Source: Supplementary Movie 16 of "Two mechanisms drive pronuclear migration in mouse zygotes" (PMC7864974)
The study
The authors fertilize mouse eggs in vitro, film the living zygotes by confocal microscopy, and perturb the cytoskeleton and motor proteins to ask how the male and female pronuclei are moved from their sites of formation.

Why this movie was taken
It compares microtubules in a control zygote and in one in which the motor protein dynein is inhibited. Top panel (Control): zygote injected with MBP, a control protein. Bottom panel (p150-CC1): zygote injected with p150-CC1, a dynein-inhibiting peptide. Both proteins were used at 30 µM. White is EMTB-mClover, a fluorescent microtubule-binding domain that labels microtubules; DNA and the cell surface are not shown. The paper describes microtubule asters in zygotes, nucleated at acentriolar microtubule-organizing centres (aMTOCs). The printed clock runs from -10 to 80 min over 19 frames, so about 5 min per frame if evenly spaced; the event that defines 0 min is not stated for this movie. Scale bar 10 µm.

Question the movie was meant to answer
How do the arrangement and behaviour of microtubules over time compare between the control and the p150-CC1-injected zygote?

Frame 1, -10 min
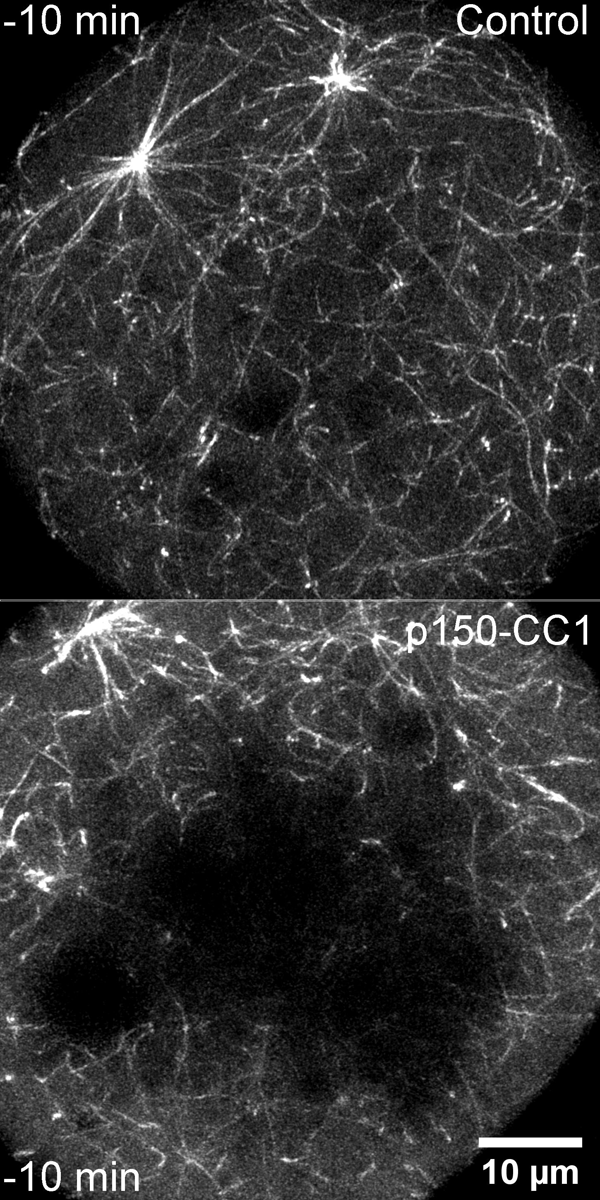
A fertilized mouse egg builds its microtubule network without centrioles: aMTOCs scattered through a very large cytoplasm nucleate the filaments, which EMTB-mClover reveals here. Dynein walks toward microtubule minus ends. In other cells it carries nuclei and organelles toward aster centres and gathers minus ends into foci; in the zygote it is a candidate for drawing pronuclei inward. p150-CC1, a fragment of dynactin's p150 subunit, binds dynein and blocks its partnership with dynactin, so the comparison asks which features of the network need dynein.

At -10 min the control already has two focused asters near one side of the cell, with long, fairly straight microtubules radiating from compact centres that are probably aMTOCs. Elsewhere its cytoplasm holds a sparse mesh of shorter, often curved filaments that reaches the interior. The p150-CC1 zygote also nucleates microtubules, including a bright fan-shaped array at the edge of the view, but its filaments lie mainly in the periphery around a large, microtubule-poor centre. A separate round, dark area near its side may be a pronucleus, though without a DNA label this is a guess. The central void could reflect lost dynein transport, displaced organelles or a different imaging depth, and one time point cannot decide.

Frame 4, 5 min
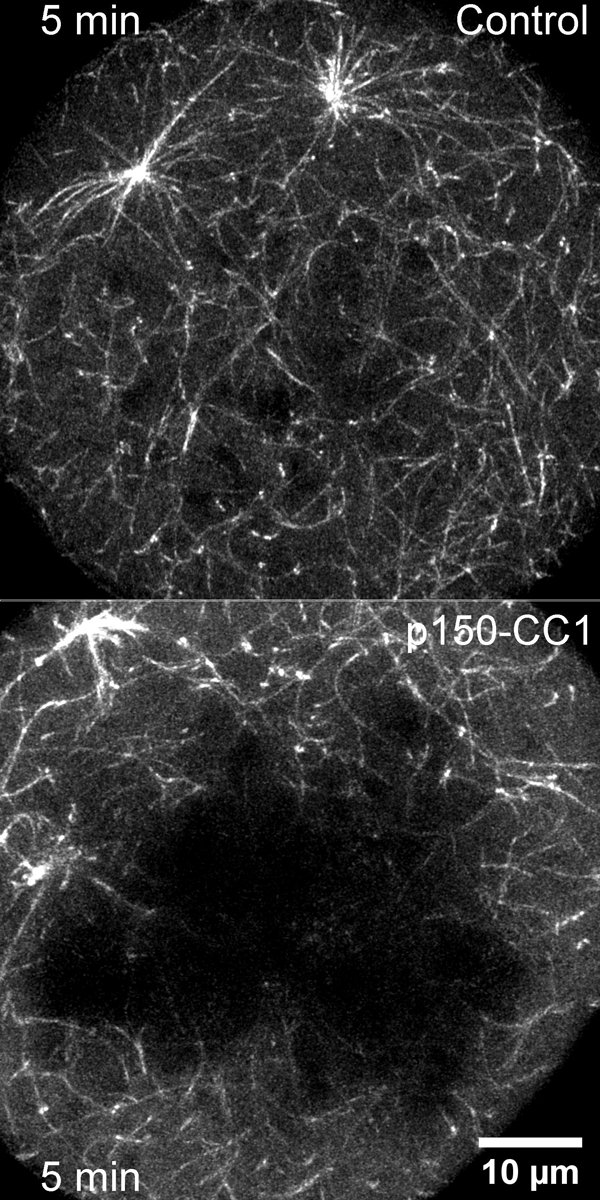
The control zygote keeps its asters as stable organizing sites while their filaments turn over. Both bright centres persist for 15 minutes and shift only about 1 µm, in the same direction, so whole-cell drift could explain it. Around them the rays are redrawn every 5 minutes, as expected if aMTOCs hold minus ends while plus ends grow and shrink. The interior mesh also changes its filaments and looks somewhat denser, especially away from the asters.

The p150-CC1 zygote still nucleates and clusters microtubules: its fan-shaped array persists, and a patch at the side becomes a more distinct focus with filaments radiating from it. Focusing therefore does not need full dynein activity, though inhibition may be incomplete. Its microtubule-poor centre is lasting. Diffuse probe is dim there too, so crowded organelles or poor light penetration may contribute. The presumed pronucleus loses its round outline and blends into this void, making that identification less secure.

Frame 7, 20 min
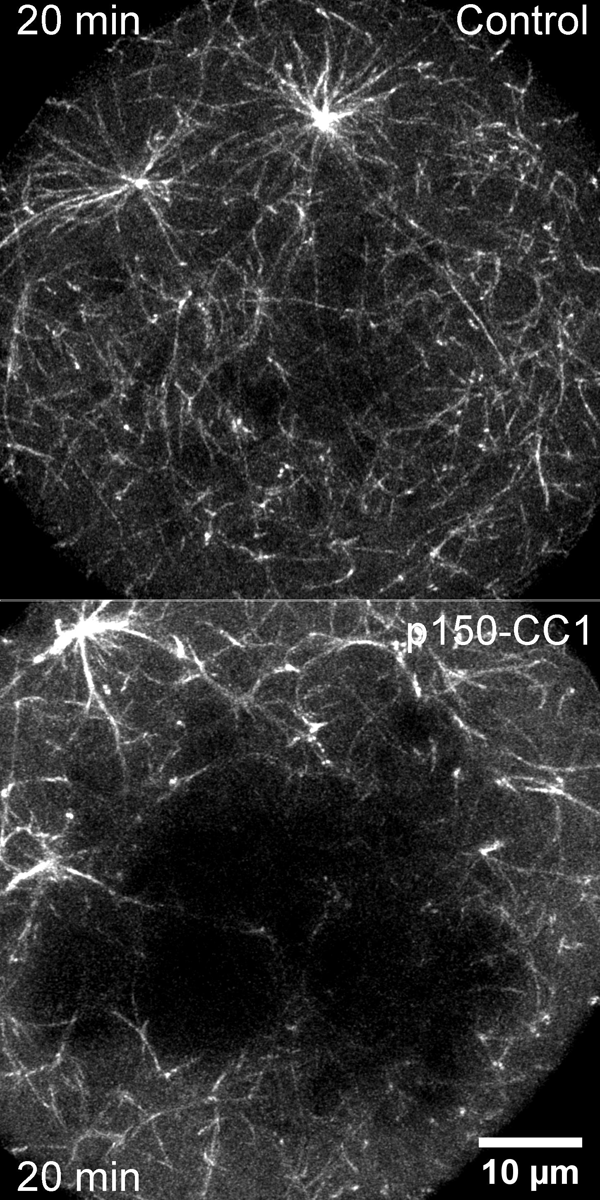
The control zygote's two asters begin to part ways. One settles about 2-3 µm inward, mostly in the first 5 minutes, and develops a more even starburst, while its neighbour moves only about 1 µm, too unequal for whole-cell drift. Both still have compact centres as their rays are redrawn, but from 10 min the neighbour's centre becomes smaller and dimmer, so it may hold less nucleating material or be leaving the focal plane. Pulling by dynein on its microtubules could draw the stronger aster inward. Pushing or flow would also fit, and elsewhere coarse centring of mouse pronuclei was found to rely on an F-actin/Myosin-Vb meshwork (PMC4725770).

In the p150-CC1 zygote the brightest aster shows no clear inward travel. Its rays lengthen and merge into thick, branching bundles, and a small star-shaped cluster persists beside the void, so nucleation, growth and bundling continue under inhibition. The earlier dark patch fades in place while a rounded compartment about 13-14 µm across becomes outlined beside it, so these are probably two bodies, one leaving the section as the other enters. The side focus tightens and sends a thin ray along this compartment's edge, toward a small microtubule cluster lying against it. The compartment may be a pronucleus that excludes the probe, making the void partly nuclear volume.

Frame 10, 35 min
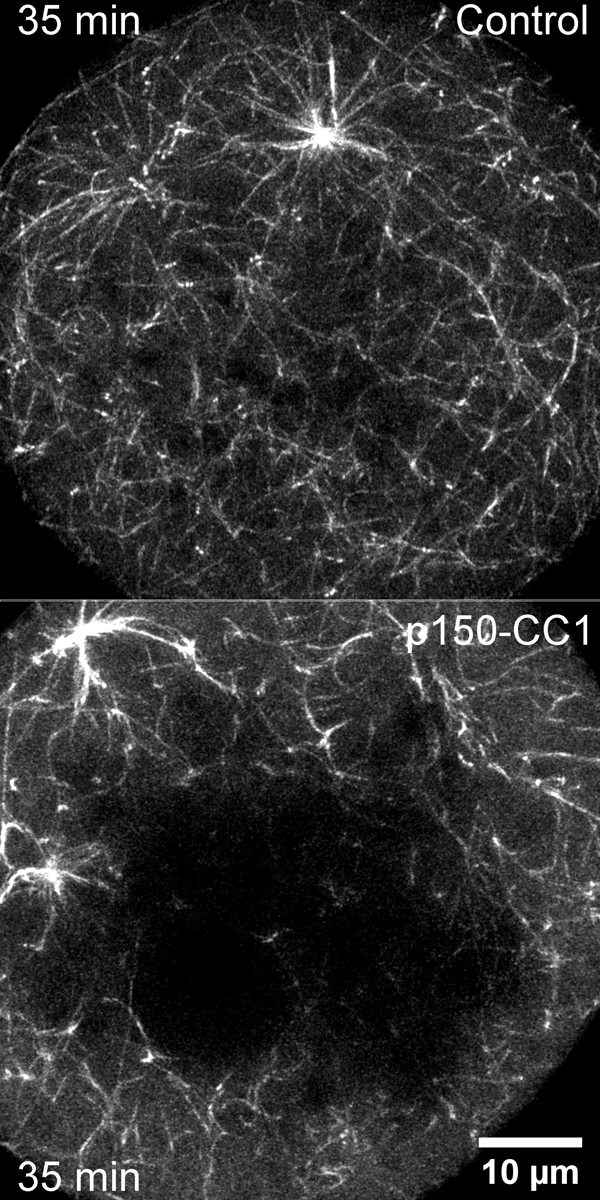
The control zygote's two asters now diverge in structure. The stronger one keeps a compact centre and creeps about another 1.5 µm inward, more slowly than its earlier jump. Its neighbour does not advance. Its compact centre breaks up over 10-15 minutes into scattered puncta, while a fan of microtubules persists on its cortical side. Its aMTOC material may be dispersing, or the centre may be leaving the focal plane. In mouse oocytes, dynein stretches MTOCs along the nuclear surface until most fragment, and p150-CC1 blocks the stretching (PMC4501430); whether anything similar acts here is a guess. The interior mesh keeps exchanging its filaments without becoming clearly denser, so growth and loss are roughly balanced there.

In the p150-CC1 zygote both foci stay put and neither breaks up. One thick bundle still links the brightest aster to the same bright knot and now continues beyond it, so this array looks more persistent than the control's rays, perhaps because bundling stabilizes it. The side focus loses its ray along the void. Microtubules still largely avoid the cell centre, although fine filaments edge into its far side. The rounded compartment, now about 15 µm across and nearly empty of probe, stands out more clearly and keeps the small bright cluster against its edge, which modestly strengthens the pronucleus interpretation.

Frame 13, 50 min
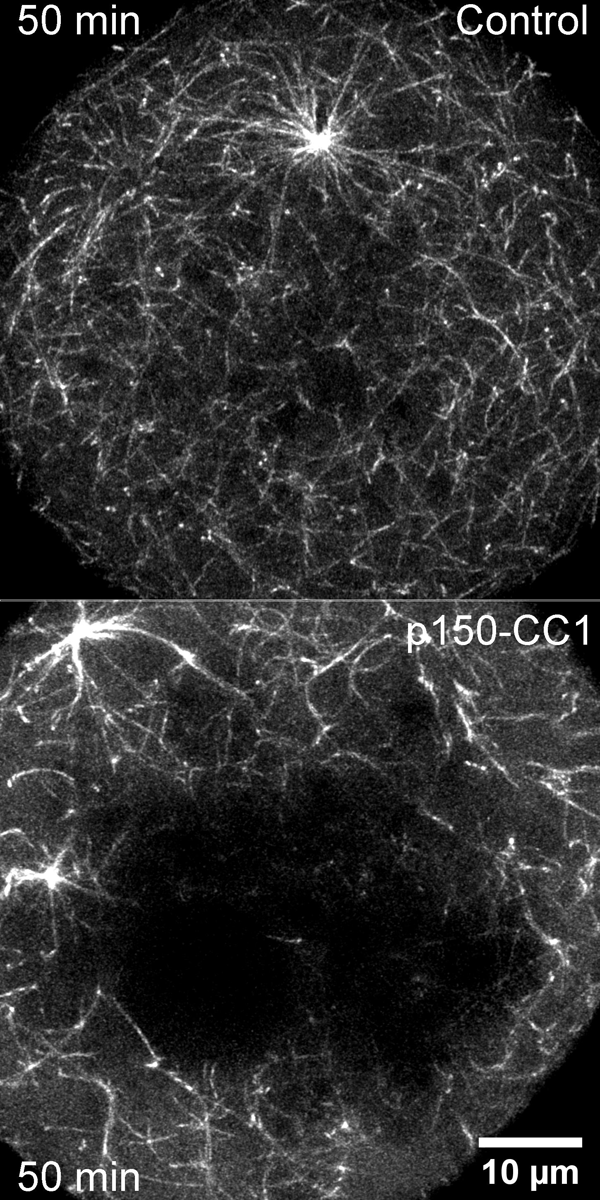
The control zygote consolidates around one dominant aster. Its centre moves only about 0.5 µm, so the inward travel has nearly stalled, yet its rays become more numerous, longer and more evenly spread, some arching toward the old neighbour. Travel is therefore not simply proportional to array size; pulling forces may now be balanced. The neighbour's puncta thin out and its centre is at its dimmest by 50 min, but curved microtubules still converge loosely on the same place. It has lost most of its compact core in this section without ceasing to organize filaments. A thick bundle in the interior mesh persists to 45 min and then thins, while short filaments thicken the network mainly in the outer half of the cell.

The p150-CC1 zygote keeps both foci nearly fixed. The same bundle from the brightest aster persists as a smoother, longer arc, suggesting slow turnover or renewal along a stable track. The filaments entering the void's far side have not advanced, so the void remains microtubule-poor. The rounded compartment widens from about 15 to 17 µm and stays almost free of probe, with the bright cluster still at its edge. An enlarging pronucleus or a section nearer the middle of a sphere would both look like this.

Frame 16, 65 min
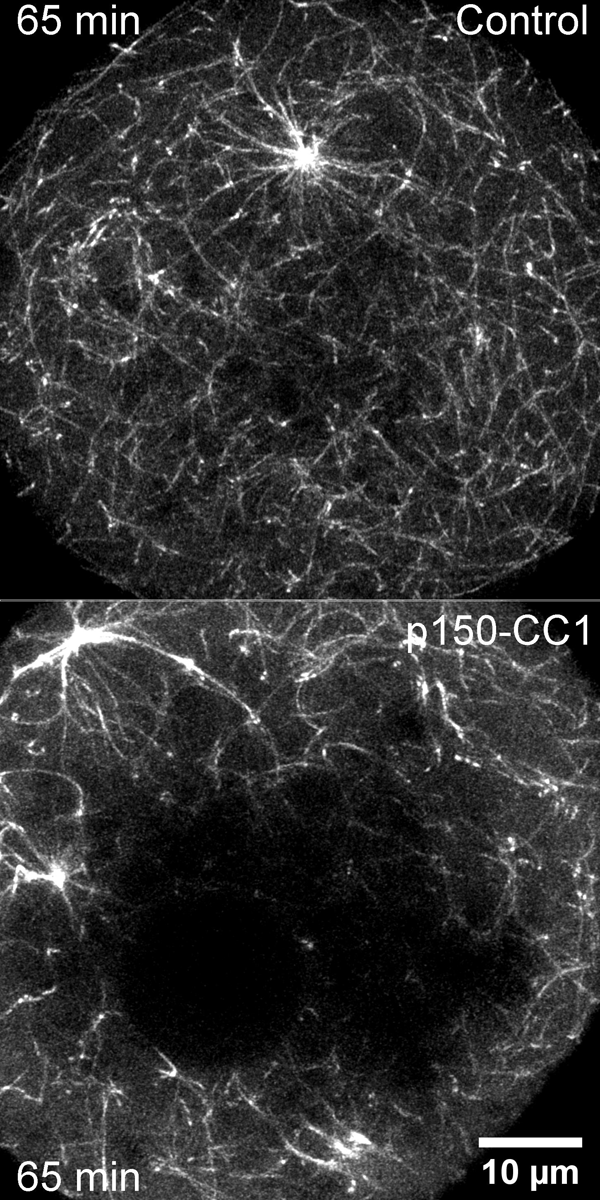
The control aster resumes its inward travel, so the near-stall at 50 min was a pause: its centre moves about 2 µm in 15 minutes, fastest at first, partly sideways along the cortex, while staying compact with rays on all sides. Balanced pulling that shifts as rays lengthen or turn over could explain this, but cytoplasmic flow could too. The old neighbour recovers a weak centre at 55 min, when rays again meet at a few bright puncta, and by 65 min these sit in a short row above a rounded area about 6-8 µm wide. A small bright cluster persists on that area's inner edge from 55 min. The area still contains much diffuse probe, unlike the other zygote's compartment, so a gap between bundles or an organelle partly in the section seems likelier than a pronucleus.

The p150-CC1 zygote keeps building arrays without moving its foci inward. The thick bundle persists, the side focus gains curved, looping rays, and a new tangle of bright bundles strengthens near the cortex from 55 min. Nucleation or bundling thus remains active but peripheral. The rounded compartment holds at about 17-17.5 µm with a clear edge and the same bright cluster beside it, again favouring a pronucleus, and the surrounding void stays microtubule-poor.

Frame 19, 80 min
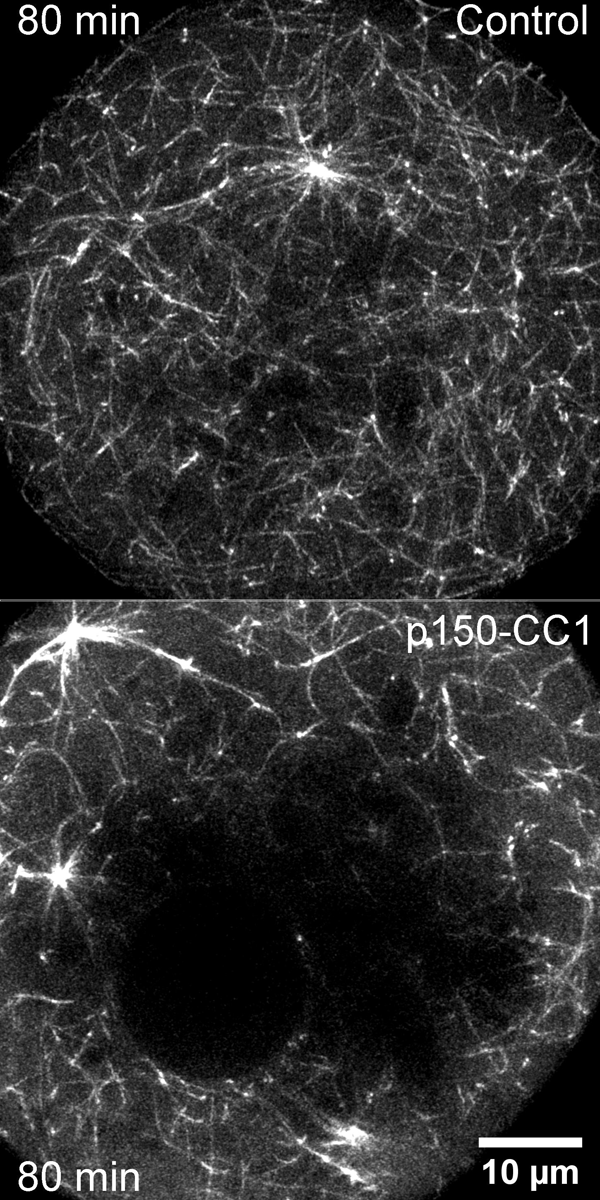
The control aster keeps inching along, about 1.5-2 µm in 15 minutes with no jump. Its centre holds together, but its array shrinks: by 80 min it has fewer, less even rays than at 65 min, while a long curved track of filaments runs from it toward where its neighbour used to be. Inward travel therefore continues as the array weakens, again not simply following its size. The nearby dark area loses its outline as microtubules cross it, and the bright cluster on its edge gives way to loose bundles, which further weakens a pronucleus reading there. Short filaments and small bundles still occupy the interior, so polymer is spread well beyond the aster.

In the p150-CC1 zygote both foci remain within about 1 µm of their positions. The side focus loses its loops and becomes a compact star, while the thick bundle from the brightest aster persists but thins. The rounded compartment is sharply bounded and about 18 µm across, still with a small bright cluster at its edge; slow swelling of a pronucleus or a slightly different section could explain this. Microtubules still mostly avoid the centre. In this pair inward aster travel and an interior network appear only without the inhibitor, whereas nucleation and focusing occur in both, though inhibition may be incomplete.

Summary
The zygote nucleates microtubules at scattered sites, probably aMTOCs, and the filaments are repeatedly redrawn between frames. The control starts with two peripheral asters and a sparse interior mesh at -10 min. One aster keeps its centre and travels about 9 µm inward by 80 min, unevenly: a jump before 20 min, a near-stall around 50 min, then renewed movement. The other dims from 10 min and breaks into puncta by 35 min. Rays still converge weakly on its site at 50-65 min, so it loosens rather than vanishes. The mesh becomes gradually denser, mainly in the outer half of the cell. Dynein pulling on aster microtubules could explain the travel, but the movie shows no forces.

The p150-CC1 zygote also nucleates, focuses and bundles microtubules. Its brightest aster and a side focus, compact by 20 min, persist to 80 min within about 1-2 µm of where they were. Peripheral arrays are remodelled, and a new tangle brightens near the cortex from 55 min, but microtubules mostly avoid a large central region. Within it, a rounded, probe-free compartment, probably a pronucleus, appears from 10-20 min and widens, with a small bright microtubule cluster against its edge.

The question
The movie answers this partly. The arrangements differ throughout: the control has an interior network (-10, 35, 80 min), sparsest at the very centre, whereas the p150-CC1 zygote has mainly peripheral arrays around a microtubule-poor centre. In equal central areas of about 40 µm, filament coverage rises from about 10 to 14% in the control but stays near 2-3% under p150-CC1. Behaviour differs too. One control aster moves inward (compare -10, 20 and 80 min) and the other loosens, while the p150-CC1 foci stay compact and nearly fixed (20 to 80 min). Both zygotes nucleate and focus microtubules, so neither process appears to need full dynein activity. One zygote per condition, a thin optical section and a void already present at -10 min prevent a firm causal claim. Another zygote in this study, not treated with an inhibitor, also has a dim, filament-poor central region early on, so such a centre is not by itself a sign of dynein loss. Without a DNA label, pronuclear movement cannot be judged.

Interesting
First, the p150-CC1 compartment widens from about 14 µm at 20 min to 18 µm at 80 min. A pronucleus may be expanding despite dynein inhibition: in an uninhibited zygote of this study a DNA-labelled male pronucleus grows from about 14 to 17 µm in an hour. Confidence is moderate, because a section nearer its equator would look similar, and that same zygote contains a dark, round, DNA-free compartment of similar size. Label DNA and nuclear envelope and measure volume.

Second, the void is also dim in diffuse probe, so displaced or clustered organelles may exclude filaments there. Confidence is low, since depth or light penetration could contribute and the compartment accounts for part of it. Label mitochondria, endoplasmic reticulum and vesicles, with an inert cytoplasmic dye, in 3D.

Third, arrays look longer-lived under inhibition. A thick bundle from the brightest p150-CC1 aster keeps much the same course from 20 to 80 min and its foci stay whole, while control rays are redrawn and one aster fragments. In mouse oocytes p150-CC1 blocks the stretching that breaks MTOCs apart (PMC4501430), so dynein might help loosen aMTOCs here too. Bundles could instead be renewed along one track. The persistence is clear, the cause uncertain. Label aMTOC proteins, photoactivate tubulin to measure turnover, track growing ends with EB3, and lower EMTB levels to check for probe-induced stabilization.

